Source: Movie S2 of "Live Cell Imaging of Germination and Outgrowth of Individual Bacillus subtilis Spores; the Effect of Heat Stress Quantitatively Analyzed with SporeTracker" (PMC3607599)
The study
The authors build a closed, air-containing slide chamber for time-lapse imaging of aerobic bacteria, and software (SporeTracker) that measures spores, cells and microcolonies in the images. They use both to follow single B. subtilis spores and vegetative cells.

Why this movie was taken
It is part of the test of the chamber with vegetative cells, before the spore experiments. Early exponential-phase cells of the laboratory wild-type strain 168 (1A700, trpC2), with no stress treatment, lie between a thin (about 160 µm) agarose pad containing LB diluted to 2.5% of its standard concentration and a glass coverslip, at 37°C. Single-panel phase contrast, 100x objective, no fluorescent marker; cells look dark on a grey background. The paper gives one frame per 30 s or 1 min and describes a 4 h series of 481 images; this file has 222 frames, so its exact interval is unsure. No clock or scale bar is seen in the first and last frames.

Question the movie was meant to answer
How do individual vegetative cells behave over time in this chamber on this medium?

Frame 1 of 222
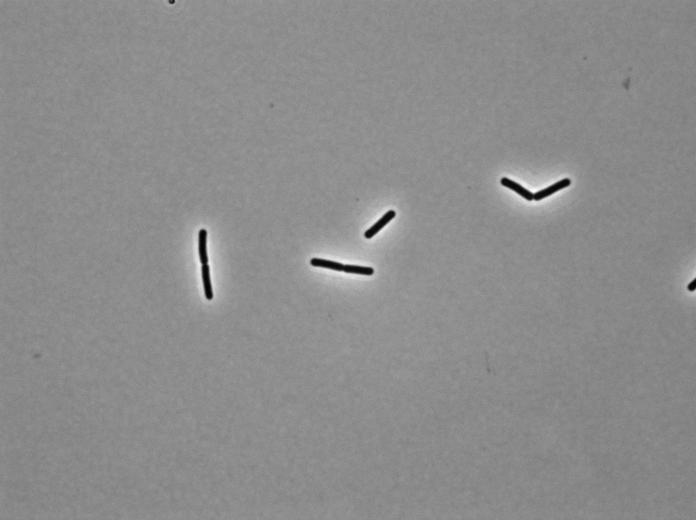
These are vegetative Bacillus subtilis rods, each growing by lengthening at nearly constant width. In other work on this species, MreB-guided enzymes insert new peptidoglycan along the side wall, FtsZ directs a septum at mid-cell, and autolysins then split the shared wall, so sisters often stay joined for a while as pairs or chains. The cells are held between coverslip and agarose, so growth should spread them sideways into microcolonies. Dilute LB must supply carbon, nitrogen and the tryptophan this trpC2 strain cannot make, while the chamber's air supplies oxygen for respiration. The movie tests whether single cells and their descendants keep growing under these conditions, and what they do if the small nutrient supply runs down.

At the start the population is sparse: one lone rod, three two-cell units and part of another cell at the field edge. The pairs show a narrow junction between sisters, as expected of cells that have recently divided or are finishing division. One pair is sharply bent at its junction, so its septum is probably complete and its wall partly split, with the new poles still touching. All the cells are evenly phase-dark, with no bright spores or pale, lysed cells, which fits intact exponential-phase cells, though one frame cannot show growth.

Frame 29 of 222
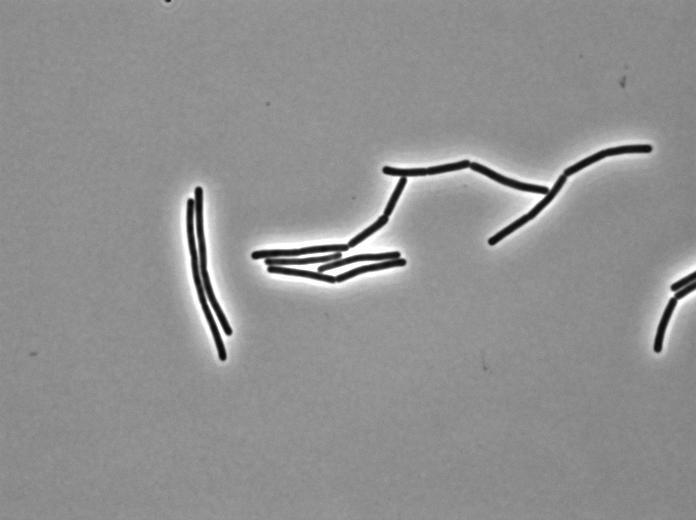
The cells are in rapid exponential growth, so the dilute LB and the chamber's air are meeting their needs so far. Each cell of the leftmost pair, and the lone rod, has produced a lineage four to five times its original length at almost unchanged width, a bit more than two mass doublings, or roughly 12-13 frames each. At one frame per minute that would be faster than is usual for this species even in rich LB, so the true interval is probably longer.

Separation follows growth. By frame 10 all three original pairs have split at their junctions, and in two of them the lengthening sisters slide past each other to lie side by side; in the bent pair, one pole presses against its sister's flank. This sliding is probably passive, driven by elongation under the agarose. Newer sisters mostly stay end to end, so division outpaces wall splitting. These chains kink at junctions, and the lone rod's chain now meets the formerly bent pair's descendants.

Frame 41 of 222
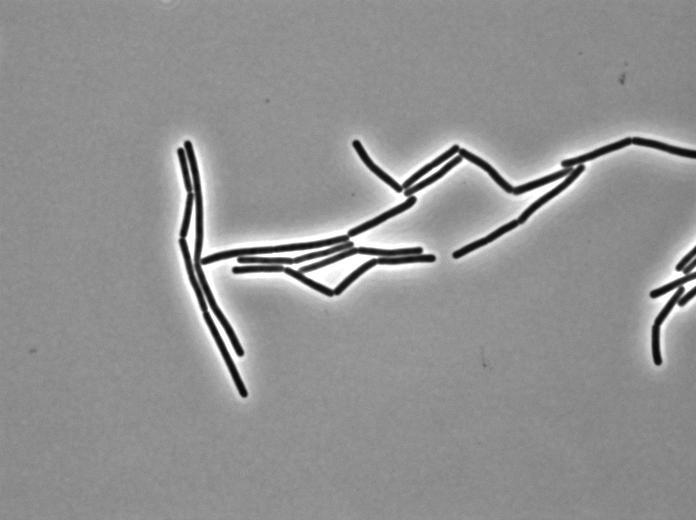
The cells keep growing and dividing, but their growth per frame drops in a single step. Until about frame 32 every lineage still doubles in roughly 13 frames; within about three frames the doubling time becomes about 22-28 frames, and it stays there to frame 41. The leftmost pair therefore lengthens about 1.6-fold over these 12 frames. Gradual drawdown of the dilute LB should slow cells progressively, so a shortened recording interval is the likelier cause; a sudden switch to a poorer nutrient in all cells is also possible. The cells stay evenly dark, with no lysis or spores.

Division and wall splitting continue: new junctions appear along the chains, and several open into sharp kinks. In other work, autolysins cut the shared wall until stress from growth snaps sisters into an angle. The far end of the lone rod's chain pivots at a kinked junction, so its terminal cell comes to lie beside a cell of the formerly bent pair's chain. The chain's other pole reaches the leftmost pair around frame 35; between frames 39 and 41 the pair's outer chain buckles at its junctions, probably from its own growth plus this push.

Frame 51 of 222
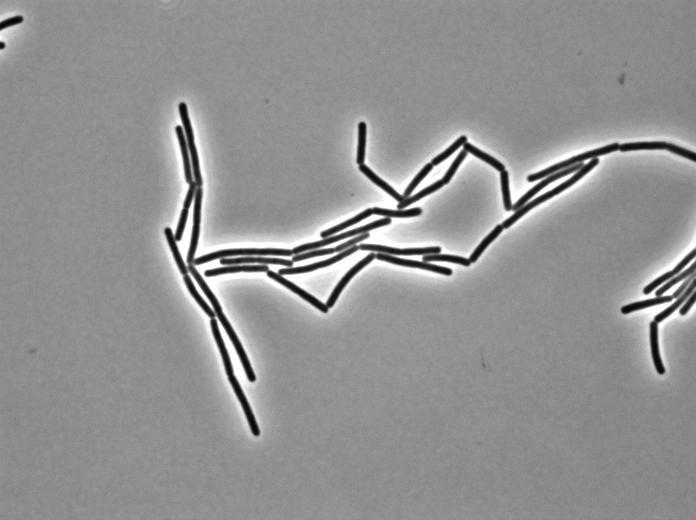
The microcolony keeps growing at the pace it has held since about frame 33: the leftmost pair's descendants add about 30-35% in total length over 10 frames, a doubling time of roughly 22-25 frames. The earlier drop was therefore a step rather than the start of a steady decline, which argues against progressive nutrient drawdown so far. Division continues, so the distance between visible junctions in this lineage falls by about a fifth. Some of these septa probably formed earlier and only now become visible as the wall splits, so true cell size is uncertain. In other work, B. subtilis divides at a smaller size in poorer medium, partly through UgtP, which senses UDP-glucose and acts on FtsZ (PMC5889556).

Wall splitting converts growth into rearrangement. Around frame 45, the free end of the formerly bent pair's lower chain meets the free end of the central bundle, then slides alongside it while its junctions bend. In the leftmost lineage, a middle junction opens and the two new poles slip past each other. Another lineage grows into view from the field edge. Slightly paler cells in the crowded bundle probably reflect neighbours' phase halos, not lysis; no spores appear.

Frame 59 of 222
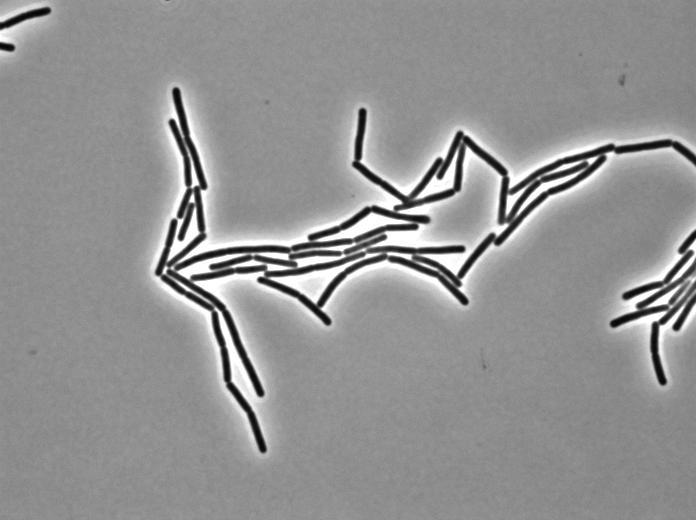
The microcolony is still growing at a steady pace: exposed chains lengthen about 20-25% over these 8 frames, a doubling time of roughly 25-28 frames, little changed since about frame 33. The remaining dilute LB still supports constant exponential growth, so the cells are not yet visibly short of nutrients. Width stays nearly constant, and new constrictions appear along several cells, so side-wall synthesis and septation continue together.

Growth in the central bundle now deforms its neighbour. Its poles press against the leftmost lineage, whose middle junction moves outward and folds into a sharp point between frames 54 and 59, probably because the split wall there acts as a hinge. Elsewhere, completed separations relieve compression: by frame 54 the V-shaped pair below the bundle has come apart, one pole sliding past its sister, and a junction in the upper loop opens the same way. No lysis or spores are visible.

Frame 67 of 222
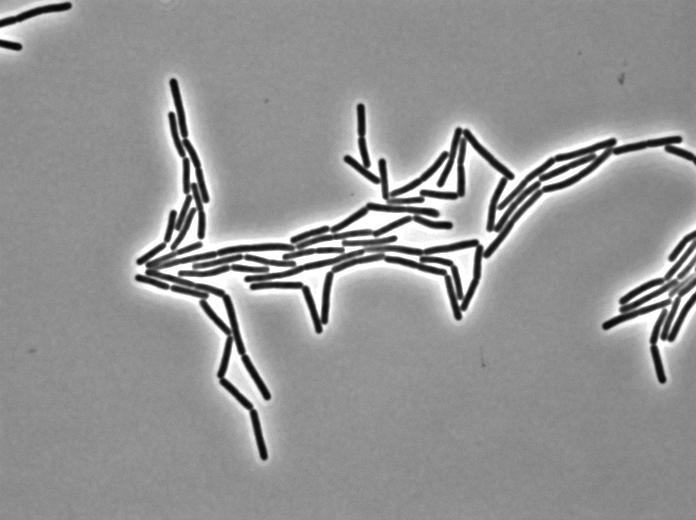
The microcolony keeps growing at about its previous pace, perhaps slightly slower, and wall splitting is now its most active visible process. Exposed cells and chains lengthen by roughly 15-25% over these 8 frames, a doubling time near 30 frames, so the remaining medium still supports growth. New constrictions, including one in the free cell above the bundle, show that division continues.

Junctions give way at different speeds. The folded tip of the leftmost lineage opens gradually from about frame 61: its two arms draw apart a little each frame, and poles from the inner chain and central bundle crowd into the widening gap, as expected when growth prises a weakened link open. Other links yield within one frame: between frames 62 and 63 a junction in the lower arm kinks sharply toward its partner, and by the next frame a junction in the upper chain swings from nearly straight to steeply bent. Septal autolysins, in other work mainly LytF, CwlS and LytE (PMC10653849), probably thin the shared wall until growth stress breaks the last link. Below the bundle, the V-shaped sisters fold closer together instead. No lysis or sporulation is visible.

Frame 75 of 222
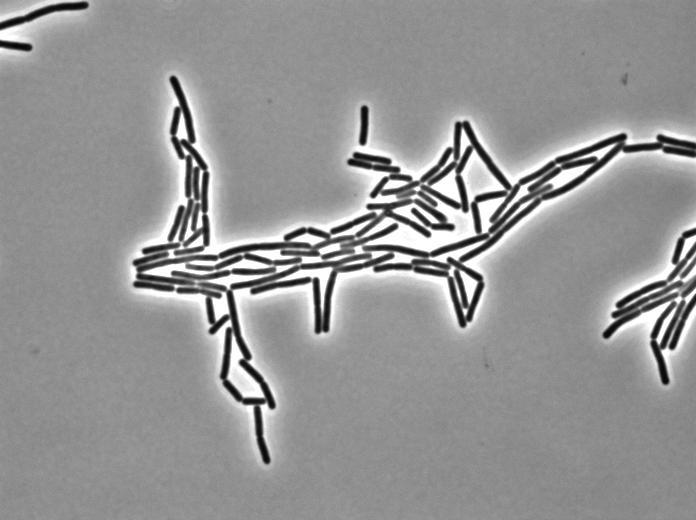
The microcolony is shifting from linked chains to shorter, more independent cells as wall splitting catches up with division. Exposed cells lengthen by only about 10-20% over these 8 frames, so growth continues at the earlier pace or slightly slower; the lowest cell now shows a mid-cell junction, confirming continued septation.

Release of sisters rearranges the crowd in steps. Around frame 68, a junction beside the lower right loop opens, and over the next frames the freed cell's pole slips inward past its sister. Between frames 72 and 75 the cells above the central bundle break into short, staggered rods, probably as several weakened links give way under accumulated growth stress.

Elsewhere, cells align in parallel. Above the bundle, a kinked cell parts from the cell above at about frame 72 and folds beside its neighbour by frame 74; the V-shaped sisters below also nearly close. Because these sisters have open space around them, crowding alone explains this poorly; an uneven wall hinge or attraction through the thin liquid film may help. No lysis or spores are visible.

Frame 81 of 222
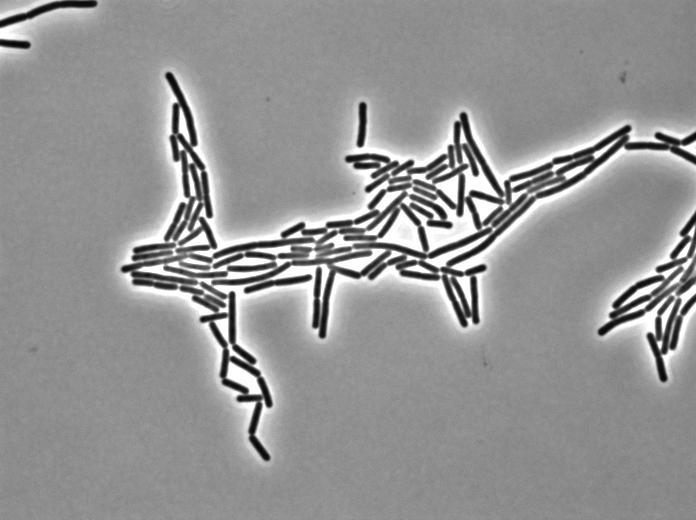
The microcolony keeps growing slowly while sister separation outpaces elongation as the visible source of change. Exposed cells, such as the lone rod above the bundle and the V-shaped sisters below it, lengthen by roughly 10% over these 6 frames, in line with the previous slow pace, so nutrients are probably limiting but not exhausted.

Links fail at scattered places and times. The sharp apex of the upper loop opens by frame 77, and one pole slips past the other. By frame 78 the kinked pair on the upper edge of the bundle has separated, and the lowest cell's mid-cell junction has bent sharply, showing that this division has reached wall splitting. A cell beneath the upper crowd swings down, and its pole later reaches the bundle. The lower right loop then breaks at its outer corner by frame 79.

This scatter fits each septum maturing on its own schedule, with local growth stress probably setting the final break. No lysis or spores are visible.

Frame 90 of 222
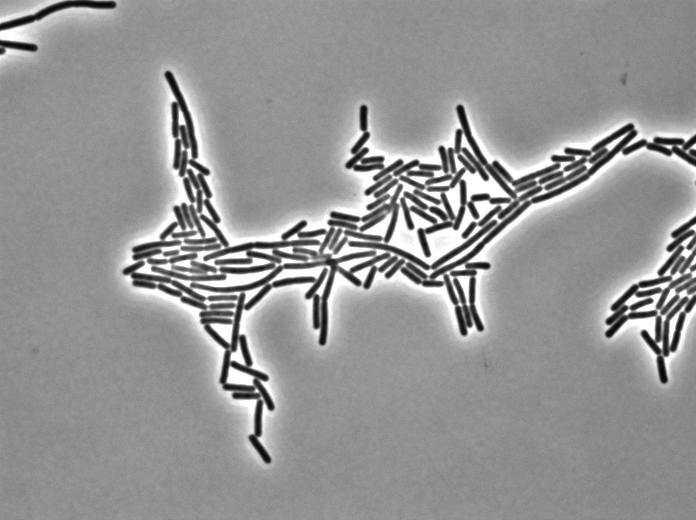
The microcolony is still growing slowly, with wall splitting now spreading through its arms. The lone rod above the bundle gains roughly 10-15% over these 9 frames. The end cell of the less crowded chain at the far field edge gains a similar fraction, so there is no clear sign that crowded cells are more starved than their neighbours.

Septa formed earlier now open. One sister in the V-shaped pair bends at mid-cell by frame 83, and its upper daughter then tilts away; the lone rod bends from about frame 85 and is sharply kinked by 87, and the link toward the neighbouring colony breaks into short, offset cells. Freed siblings stack side by side below the left bundle.

Pressure also builds inside the central bundle. From about frame 82 to frame 90, short cells there rotate from lying along it to lying across it. Where a pole meets the bundle, a dark spot appears and persists from about frame 85, probably because cells overlap or tilt there. No lysis or spores are visible.

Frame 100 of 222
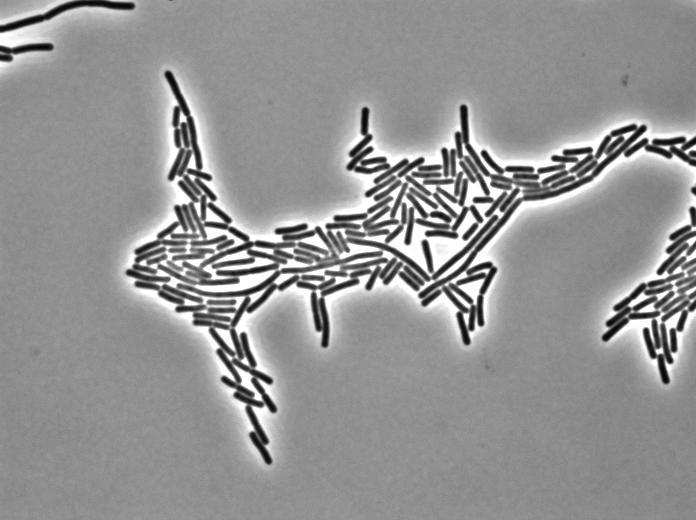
The microcolony is still growing slowly, and its rods are packing into shorter, more parallel groups as sisters separate. The free cell above the upper crowd lengthens by roughly 8%, in line with the last intervals, so nutrients are probably limiting but not exhausted. The arm tips no longer advance, so growth now shows mainly as denser packing between them.

The lower arm changes most. Its zigzag of linked cells loosens by about frame 95, then between frames 97 and 98 folds into a staggered stack, including the two lowest cells, which now lie partly side by side. Open medium surrounds this arm, so crowding alone cannot explain the alignment; capillary attraction in the thin liquid film may draw freed cells together once their wall hinges yield. The arm toward the neighbouring colony also breaks into offset cells near its tip around frame 98.

In the central bundle, the dark spot fades by frame 97 as a cell pointing out of the bundle swings to lie along it, so any overlap there was probably temporary, relieved by sideways sliding. No lysis or spores are visible.

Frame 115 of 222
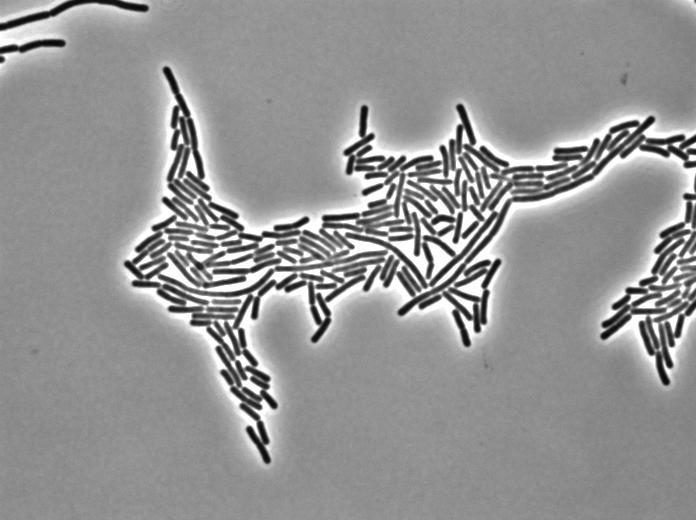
Growth continues at about the slow pace of the previous interval, while divisions already under way mature into separate cells. The free cell above the upper crowd lengthens about 15% over these 15 frames, a doubling time near 75-80 frames, and the packed area of the colony grows at a similar rate; the tip of the upper left arm gains only a few percent, so individual cells differ. Supply is probably limiting, but the cells still build wall. No lysis or spores are visible.

The longer V-shaped sister below the bundle bends at mid-cell from about frame 103 and is sharply folded by frame 107, while its partner stays nearly straight. The lone cell inside the right-hand gap kinks at about frames 110-112, and a junction appears in the tip rod of the upper arm. Open space beside these cells suggests that crowding is not needed to reveal a weakened septum.

Neighbours crowd into that gap, so sideways growth is filling internal space. Beside it, the outer straight chain slides steadily outward past its partner, probably pushed by its own elongation and the packed cells behind it.

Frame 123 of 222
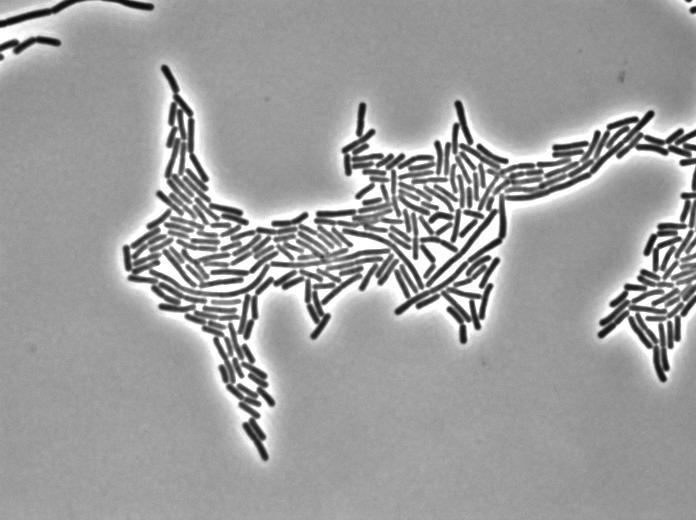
The microcolony is still growing slowly, and stored growth strain is now bending it at maturing septa. Exposed rods gain about 2-7% over these 8 frames; the free cell above the upper crowd keeps its earlier pace, so supply is low but not yet visibly falling.

The outer chain beside the right-hand gap, which had been sliding outward, now buckles. It bows by frame 118 and folds progressively at one junction until its upper segment stands steeply angled by frames 120-123, parting from its partner. Its lower end advances little, so it is probably held at both ends while its own elongation and the crowded cells behind push it sideways. This gradual fold, unlike the earlier abrupt breaks, suggests a wall link thin enough to hinge but still holding.

Septa also yield at free edges: the lowest cell of the lower right loop kinks at mid-cell by frame 119, as does a chain in the separate lineage at the far field edge, and the upper arm's tip bends at its junction. No lysis or spores are visible.

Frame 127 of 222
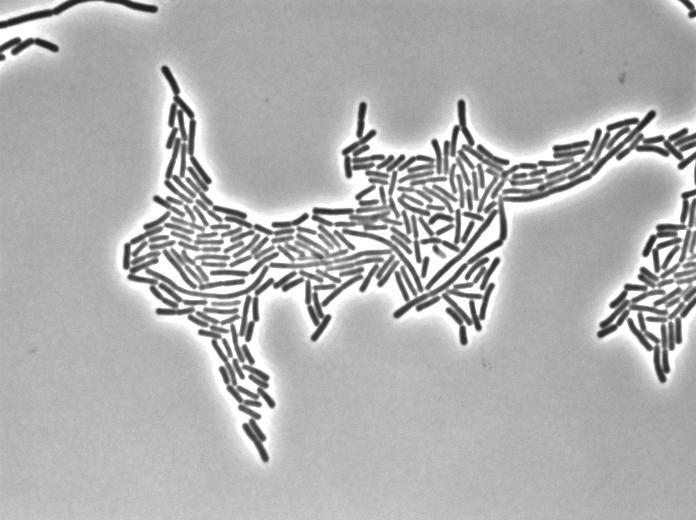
The microcolony changes little in size over these four frames, but cells inside the right-hand gap abruptly become mobile. A rod there holds its place through frame 125. By frame 126 that position is empty and a blurred, short object lies nearby with a reoriented rod; by frame 127 a short rod stands upright and a paler, less sharp one lies beside it. Probably a last wall link failed and freed sisters into liquid. The blur suggests movement during exposure or tilt out of the layer, driven by thermal motion, released strain or flagella. In other work, separated B. subtilis cells are often motile, but this short shift cannot distinguish these causes.

Elsewhere, cells hold their places apart from an edge rod below the left bundle that rotates slightly outward; the upper left arm's tip does not move. Where short cells meet the long central chain, a blurred dark contact persists, so slight overlap or tilting is again plausible there. The general paling by frame 127 includes the background and is probably optical, not lysis.

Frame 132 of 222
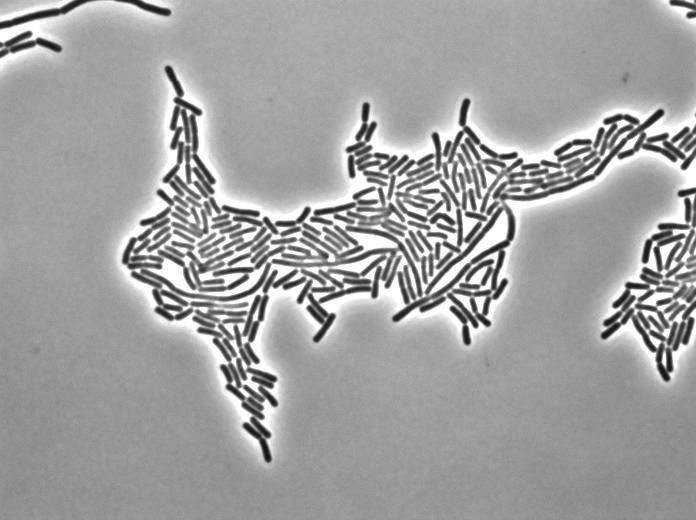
The microcolony is still growing slowly, and many mature septa yield within a single frame step. Almost all of the change falls between frames 128 and 129; the frames on either side look nearly static. Separate lineages rearrange at that step and image contrast shifts with it, yet two well-exposed rods gain no more than about 3% in length across it. A physical disturbance such as refocusing is therefore more likely than a long recording pause or a coordinated response: it probably shook apart links that autolysins had already weakened.

The outcomes fit that reading. The lowest cell's link bends, leaving one daughter upright and the other beside its neighbour; the straight edge pair below the left bundle folds into a V, and the cell under the upper arm's tip swings across the arm. The lone cell above the upper crowd also splits, its daughters coming to lie side by side. Inside the left bundle, longer rods resolve into shorter, angled cells, and a dark contact there suggests overlap.

In the right-hand gap, cells stay reoriented after frame 129 rather than swimming, which makes flagellar motility less likely. No lysis or spores are visible.

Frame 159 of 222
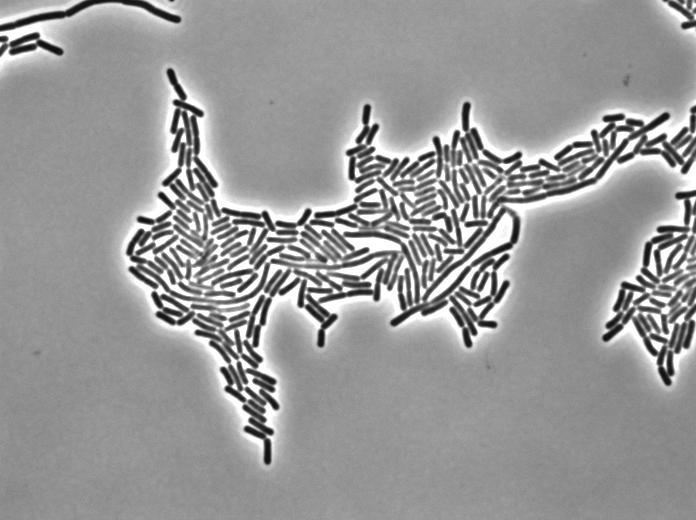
The microcolony nearly stops growing in this interval, while septa formed earlier keep maturing. Exposed rods gain about 6-9% over these 27 frames, most of it before about frame 143 and only 1-3% afterward, so nutrients or oxygen have probably become limiting. The outline is a poor guide here, because the arm tips stopped advancing long before. In other work, starving B. subtilis can go on to sporulate, but the cells show no phase-bright spores and no clear lysis.

The remaining growth goes partly inward. In the left bundle, cells fill the open space above the long curved chain, mostly by about frame 150. Some packed cells then look paler and blurred, which could be halo overlap or slight tilting out of the layer.

Separation continues at several sites. By frame 141 the lower arm's tip cell stands upright and a cell swings outward from the lower right loop; by about frame 145, links in the upper crowd yield short parallel rods. The outermost cell below the central bundle stays nearly straight through frame 150, then bends at mid-cell by 155. That late bend suggests autolysins still act on finished septa despite little elongation.

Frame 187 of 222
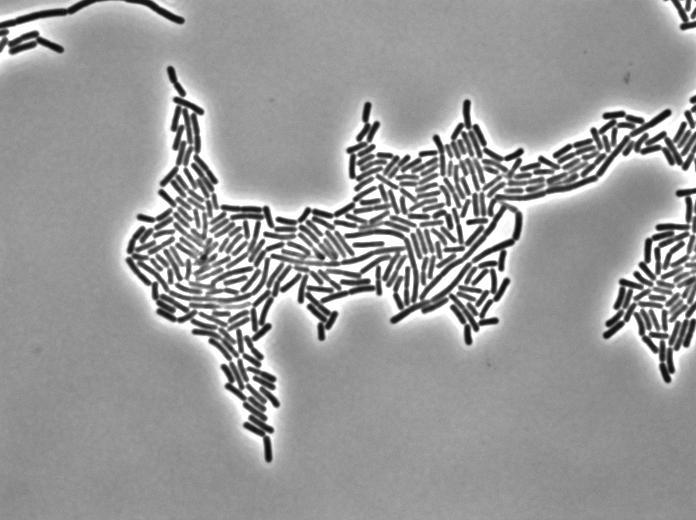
Net growth has almost stopped, but wall splitting continues, so separation now lags well behind elongation. Over 28 frames exposed single rods gain no more than about 2% in length. Nutrients or oxygen are probably now limiting; in other work, B. subtilis autolysins can act on finished septa without much new growth.

Links fail one at a time at separate places. Where the lower arm leaves the left bundle, an edge chain kinks between frames 169 and 170. In the central gap, a rod lying against the long chain pulls free from about frame 172 and lies loose by 175. Between 178 and 182, a small cell below the central bundle swings beside its neighbour. The different timings fit each septum weakening on its own schedule, not one shared disturbance.

A dark spot persists in the left bundle from about frame 170, and another is visible in the central bundle by 187, so crowded cells probably tilt or overlap locally. The cells show no phase-bright spores or clear lysis, which fits an early standstill rather than visible sporulation.

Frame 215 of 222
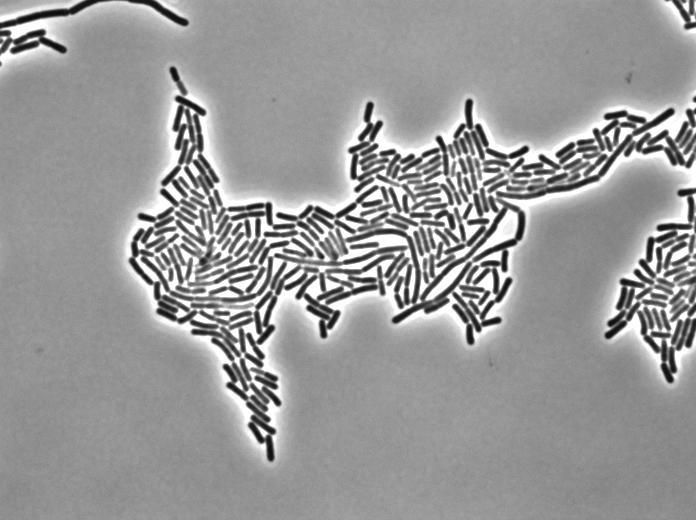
The microcolony is at a standstill, and one cell is probably lysing slowly. The second cell from the tip of the upper left arm stays evenly phase-dark until about frame 197, though it probably shortens slightly by about frame 192. It then pales steadily from about frame 200, while its neighbours stay dark, and by 215 it has lost about a third of its contrast. The cell sits in a thin, exposed line, so crowding and halo overlap explain this poorly. Such gradual paling fits slow loss of cytoplasm through a weakened wall better than a sudden burst. In other work, LytC and LytD are the main enzymes of autolysis, which loss of membrane energy can trigger (PMC10653849); prophage genes can also lyse cells, and this movie cannot identify the cause.

Otherwise, isolated rods keep the same length and the outline stays in place apart from a small shift of the whole field. A little rearrangement persists: near the lower arm's tip, a rod swings to a steeper angle between frames 202 and 203. Several long chains remain end to end, so separation is also incomplete. No phase-bright spores are visible.

